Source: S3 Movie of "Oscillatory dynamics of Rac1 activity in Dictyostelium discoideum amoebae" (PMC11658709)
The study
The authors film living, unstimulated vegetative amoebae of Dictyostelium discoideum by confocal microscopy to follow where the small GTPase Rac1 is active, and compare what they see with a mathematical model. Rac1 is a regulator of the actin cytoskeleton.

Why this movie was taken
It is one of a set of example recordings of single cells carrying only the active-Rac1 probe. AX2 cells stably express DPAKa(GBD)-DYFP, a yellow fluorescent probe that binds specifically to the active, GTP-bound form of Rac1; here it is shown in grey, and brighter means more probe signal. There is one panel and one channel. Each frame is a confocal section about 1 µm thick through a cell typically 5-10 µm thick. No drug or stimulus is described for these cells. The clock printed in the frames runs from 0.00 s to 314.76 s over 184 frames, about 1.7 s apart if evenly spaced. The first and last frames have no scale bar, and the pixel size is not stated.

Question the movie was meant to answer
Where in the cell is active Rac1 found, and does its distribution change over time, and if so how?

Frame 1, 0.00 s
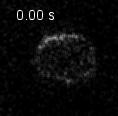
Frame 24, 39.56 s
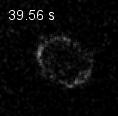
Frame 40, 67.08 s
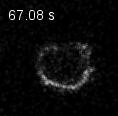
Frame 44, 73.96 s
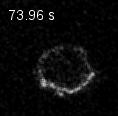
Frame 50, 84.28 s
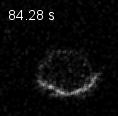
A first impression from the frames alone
The Rac1 domain alternates between opposite sides along one axis without a stimulus, by a different route each time. Seen in frames: the dominant arc lies on one side (0-25 s), on the opposite side (about 60-100 s), back on the first side (about 120-165 s), on the flank and lower side (about 185-225 s), then on the first side again (about 290-315 s). The routes differ: two coexisting poles (33-55 s), a central break in the front with activity on both sides (98-122 s), a swing through the flank (162-187 s) and a nearly dim state (230-250 s). Inference: if the axis persists while the route varies, something slower than Rac1 may store it, such as adhesions, cortical composition, or the position of the nucleus and centrosome. A delayed-inhibition oscillator in an elongated section could also do this. Only about two cycles were filmed, in one cell.

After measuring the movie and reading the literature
Rac1 front switches sides; no lasting axis shown
In this one unstimulated amoeba the patch of active Rac1 really does swap sides and come back about every 140 seconds, as the paper already shows, but only one of the two away-swings lands on the opposite side and a remembered axis is not supported.

A remembered axis is not supported, and the test that could settle it, markers for adhesions, nucleus or centrosome in many cells, cannot be run on this material. What is real is the side switching, and that is the published point of the movie.

In this one cell the dominant Rac1 front points up-left at 0-28 s (+113 degrees), down at 55-98 s (-86), up-left at 110-165 s (+117), left and slightly down at 185-225 s (-150), and up-left at 285-315 s (+113). The pattern inverts after about 70 s and returns after about 140 s. Both together exceed non-oscillating noise in 9 of 9 outline settings, although in one the inversion itself is missing. Net winding is nil, while the same measurement picks up rotation in S1 and S7.

The axis does not last. Only one of two away-fronts lies opposite. Axial order beats its null in 1 of 9 settings with one null and 2 of 9 with another, and falls in the second half. A preference for one side beats its null in none.

The routes do vary, as the first reader said. Two of four transfers pass through a two-peak state: one with arcs at left and lower right, one with arcs at left and upper right. The third goes through the flank, and the fourth follows a dim period. I first called the opening two a single mechanism; measured by sector they are not the same shape, and in the first the right-hand arc appears at lower right and is not seen travelling there. In the dimming the rim fades much more than the interior, so bleaching is unlikely, but a change of focus is possible.

The likeliest cause is a noisy standing wave. In the paper's model each new peak forms half a perimeter from the last, so one or two returns to the same side need no store. This is inference: no inhibitor is imaged. A cup or tilted rotation crossing the single section could contribute late in the record.

The paper captions this movie as the representative oscillating monopole, gives 140 +/- 20 s and the two-maximum transfer, shows the cell in Fig 1B and 1E and, by eye, plots its kymograph in Fig 6B, where the displaced second patch is visible. Spontaneous rotation and oscillation of shape in vegetative cells date from 2008. None of the five other movies repeats the single-domain alternation. What is left is an undiscussed irregular second cycle in one cell.

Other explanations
(a) A slower cue (adhesions, cortex, nucleus, centrosome) stores an axis: about 6%. For: three upper fronts at 113, 117, 113 deg in the main setting. Against: axial order beats the null in only 1-2 of 9 settings, side preference in 0 of 9, and 1 of 2 away-fronts is off the axis. The deciding test needs markers in many cells and cannot be run here.
(b) Cell elongation sets the axis: under 5%. Weighted mean cos2 between the Rac1 axis and the long axis is 0.03. The outline is drawn from the probe itself, so this is a weak test.
(c) Tilted rotation, or a macropinocytic cup crossing the section: about 12% for part of the record, chiefly 185-270 s. For: the authors say some oscillating domains are cross-sections through cups; the rim dims late. Against: alternation is clear in the first cycle. Needs volumes; untested.
(d) Bleaching, saturation, splicing: under 2%.
Percentages are judgements and (c) may overlap the best explanation.

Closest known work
Nearest: PMC11658709 (source, opened): same movie, alternation, period, kymograph, two-maximum transfer. Left over: the irregular second cycle is plotted in Fig 6B but not discussed, and axis persistence is not tested; my test is negative.
PMC2581918 (opened): vegetative and starved Dictyostelium show elongation, rotation and oscillation of shape without stimulus, periods 2.5-3.5 min; there oscillation is re-extension at an angle to the long axis, and shape was measured, not Rac1.
PMC3199247 (opened): after actin depolymerisation each PTEN entry starts roughly opposite the previous one; other marker, treated cells.
PMC6432713 (opened): Ras and PIP3 travelling waves in drug-treated cells.
PMC9179490 (opened): centrosome behind nucleus in directed migration; no test of reversals in the passages read.
PMC8666840 (opened): 'oscillatory mode' is whole-perimeter spreading and contraction.
PMC10553818 (abstract only): local negative feedback on Rac in neutrophil-like cells.

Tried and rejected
First outline lost the cell in several intervals, replaced in a check. Axis memory: axial order against two nulls, nine settings and split halves, not robust. Side preference: not supported. Long-axis guidance: none, weak test. My own claim that transfers 1 and 2 are one mechanism: withdrawn after the sector test. Velocity of the outline correlates with front direction (0.72, near-zero lag) but the outline depends on probe brightness, so unused. S5: failed once on empty frames, rerun without them, mean resultant only 0.53, so the measure is crude in an irregular cell. S8 interval was entered as 1 s; the clock gives about 1.29 s.

